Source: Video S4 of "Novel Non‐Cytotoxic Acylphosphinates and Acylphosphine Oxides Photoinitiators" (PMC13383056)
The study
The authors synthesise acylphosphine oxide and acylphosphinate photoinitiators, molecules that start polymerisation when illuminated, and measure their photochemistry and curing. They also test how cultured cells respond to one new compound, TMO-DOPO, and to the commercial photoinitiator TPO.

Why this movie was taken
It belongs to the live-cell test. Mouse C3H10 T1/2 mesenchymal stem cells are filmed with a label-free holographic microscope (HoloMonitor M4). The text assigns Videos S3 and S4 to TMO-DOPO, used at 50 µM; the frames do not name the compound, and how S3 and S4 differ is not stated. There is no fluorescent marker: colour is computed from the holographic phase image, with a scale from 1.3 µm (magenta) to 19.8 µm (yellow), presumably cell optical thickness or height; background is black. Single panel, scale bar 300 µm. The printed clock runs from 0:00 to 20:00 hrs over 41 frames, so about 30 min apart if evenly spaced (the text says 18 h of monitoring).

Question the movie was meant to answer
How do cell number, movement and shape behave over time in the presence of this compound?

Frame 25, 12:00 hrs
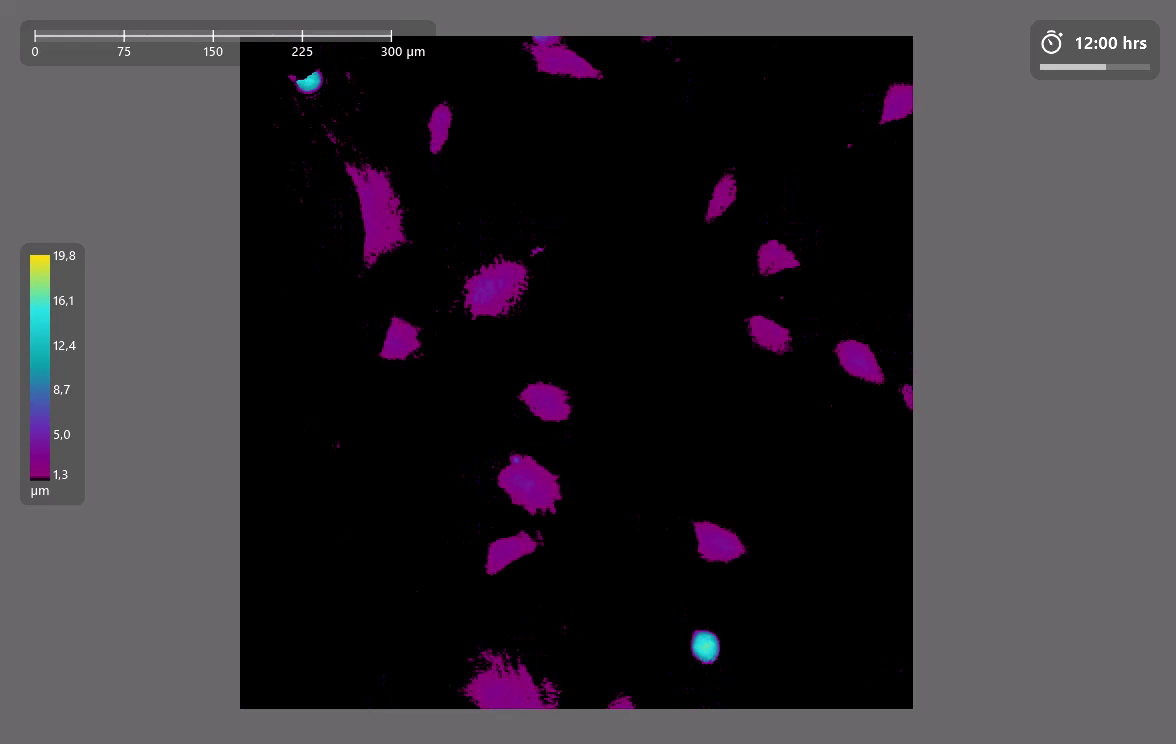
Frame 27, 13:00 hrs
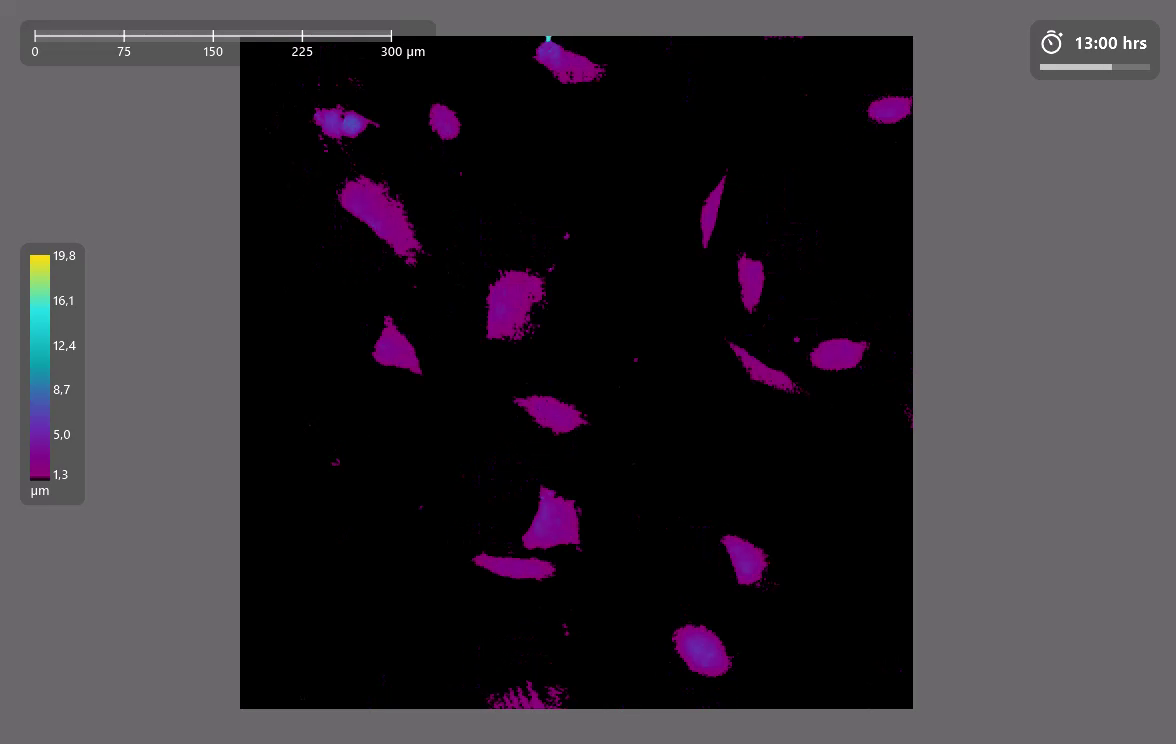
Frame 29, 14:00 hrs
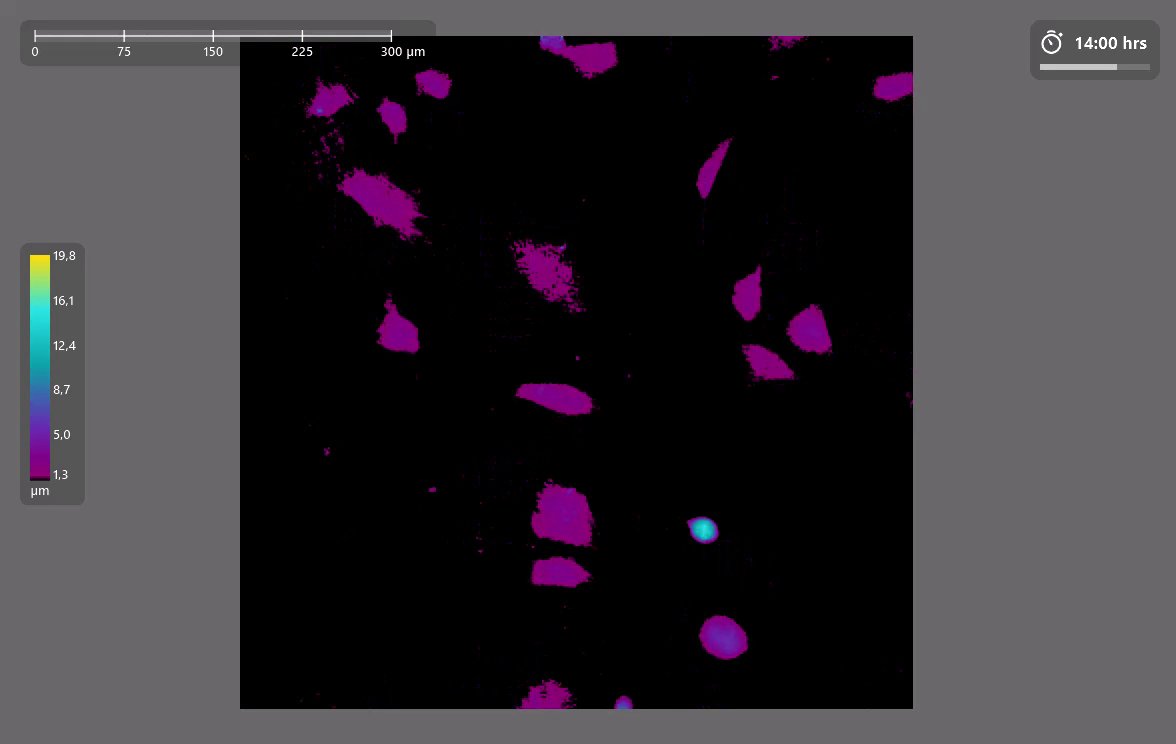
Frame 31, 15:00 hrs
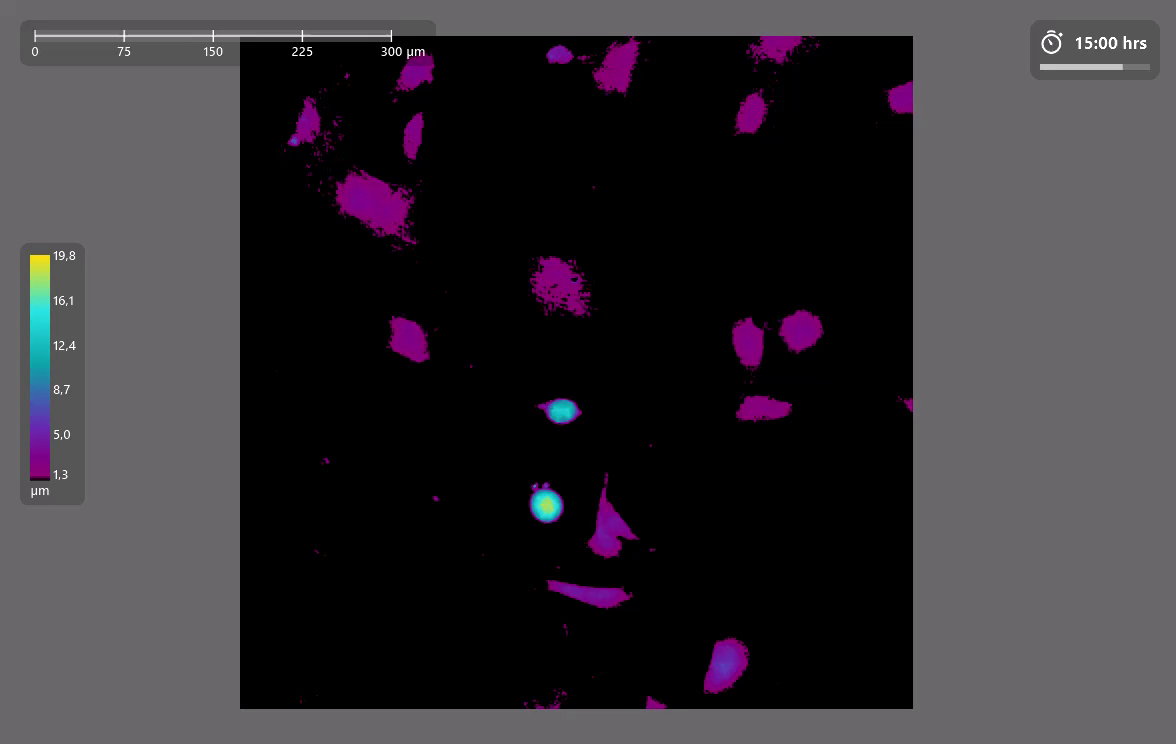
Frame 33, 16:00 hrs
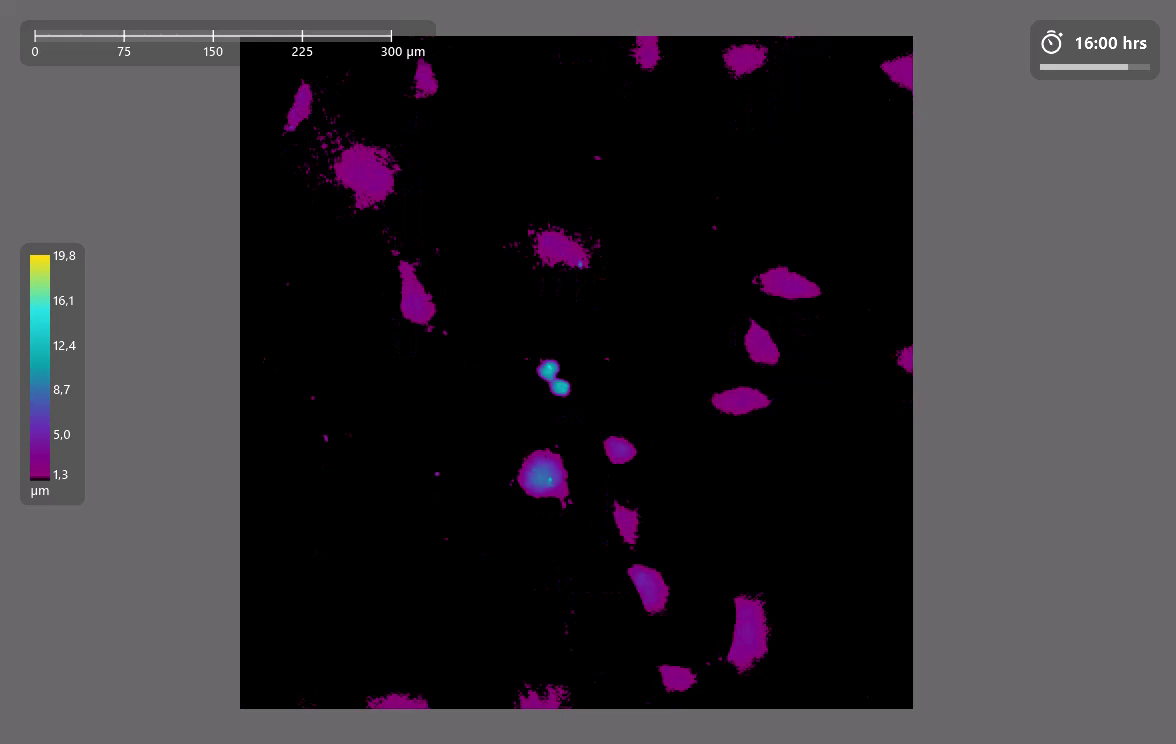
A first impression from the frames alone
A cell rounds, forms unequal lobes as if in cytokinesis, then respreads as one cell and stays single for seven hours. Seen: a compact tall body at 12:00, an elongated body with a small and a larger lobe plus a side bulge at 12:30, then one smooth thick oval at 13:00 that never releases a second cell. Established: furrow regression or a failed spindle gives a binucleate or tetraploid cell, and chemical stress can cause this. Inference: the lobed stage makes furrow regression or an abnormal (perhaps multipolar) division more likely than simple detachment. An effect like this on division could be missed by viability and cell counts. It cannot be assigned to the compound without a control.

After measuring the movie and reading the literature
Two cells round, form lobes, but stay undivided
In a film of mouse stem-like cells treated with a new photoinitiator, 2 of 9 cells that could be followed through rounding formed lobes as if dividing but flattened back out as one cell, while the other seven split in two; whether the compound plays any part cannot be told.

What could not be tested comes first. There is no vehicle control, no label for DNA or membrane, and only one image per 30 minutes. So cause, nuclei and furrow are not seen, and the count is small: 2 of 9 scorable roundings in one movie.

The observation itself holds. A spindle near the lower edge becomes a smooth round body at 12:00, a lobed body at 12:30 and one oval at 13:00. It stays one connected object for the remaining 15 frames. I converted colour to optical thickness and summed it as a rough measure of cell mass. The flattened product averages 3848, against 2679-3839 before rounding, when the cell touched the image border. Daughters of normal divisions in the same film measure about 970 to 1900. A right-edge cell of 2807-3343, close to the focal cell in size, left an interior daughter of about 1600. The proxy is imprecise: one normal pair adds up to 1.4 times its mother. Even so, the focal product is about twice the largest daughter, so a lost or hidden sister is unlikely.

The first reader missed a second case. A large central cell rounds at 15:00, is lobed at 15:30 and is single from 16:00 to 20:00.

I put failed division at about 80% for each. Whether the attempt was multipolar is less clear than I first wrote. An automatic count finds three height peaks in the second cell but only two, unequal, in the focal cell. An edge-cut cell that also showed three peaks divided in two. Large size is at best a hint: the failures are the two largest of seven interior rounded cells, but the right-edge cell overlaps the focal cell in size and divided. Mitotic slippage with blebbing is the main rival, and re-fusion between frames cannot be told from furrow regression.

The other movies do not help with cause. S3, the same compound, has one candidate cropped by the border. TPO cells in S1 and S2 are shrunken and immobile.

The paper does not report this. It describes rising counts and normal proliferation; Figure 7 shows counts, tracks and shape. The supplement's confluence figure was read only as a caption because its image could not be opened. Cytokinesis regression and multipolar divisions that fuse back have been filmed after chrysotile, and tetraploid mouse fibroblasts often divide multipolarly. What remains is a new instance of a known event, useful mainly as a reminder that cell counts miss undivided mitoses. Vehicle wells and the other imaged positions would settle whether it matters.

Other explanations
1) Mitotic slippage or strong blebbing without true furrows, about 12%. For: two small bodies beside the second cell at 15:00 (though bright granules were already on it at 14:30) and unequal lobes. Against: lobes are large and tall and follow a smooth round stage.
2) Normal division with a daughter lost or overlapping, about 3%. Against: the single product keeps the mother's volume in 15 frames, no separation, no unexplained object nearby.
3) Full separation and re-fusion between frames: same end state, cannot be told from furrow regression at 30 min.
4) Detachment and reattachment without mitosis, about 4%. Against: the lobed stage.
5) Phase or display artefact, about 2%. Explains the transient volume rise; not the lobing or singleness, since clean two-lobed bodies are measured the same way in other cells.
6) On cause: background failure unrelated to the compound, the default reading without a vehicle control.

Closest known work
Nearest opened: PMC4891019, live imaging of chrysotile-treated RPE-1 and LC-HK2 cells: cytokinesis regression, and multipolar mitoses whose daughters fuse back into bi- or multinucleated cells. Same: division starts and ends as one cell. Differs: agent, cells, and nuclei were seen there. What is left as new here: only the instance, two unlabelled C3H10T1/2 cells in a TMO-DOPO movie.
PMC3208627 (opened): tetraploid 3T3 and MEF cells often divide multipolarly (15-18% in control 3T3); tetraploidy was drug-induced.
PMC6721694 (opened): heat stress causes cytokinesis failure, polyploidy and multipolar division in cancer cells.
Abstract only: PMC11090133 (furrow regression in hepatocytes), PMC4910772 (nanotube-induced binucleation).
No paper was found on failed division with TMO-DOPO or in holographic films of C3H10T1/2.

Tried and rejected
Daughter leaving by the edge or hidden by overlap: rejected by volume and object lists. Two nuclei in respread height maps: not resolved. Three lobes in the focal cell: not supported by peak count, two peaks only. Large size as the predictor of failure: weakened by a similar-sized right-edge cell that divided. Rise to 5974 as growth: rejected, normal roundings rise too. S3 as a replicate: candidate cropped, and its 9.4 um scale saturates. TPO movies as controls: cells moribund. C3H10T1/2 karyotype search: nothing usable.

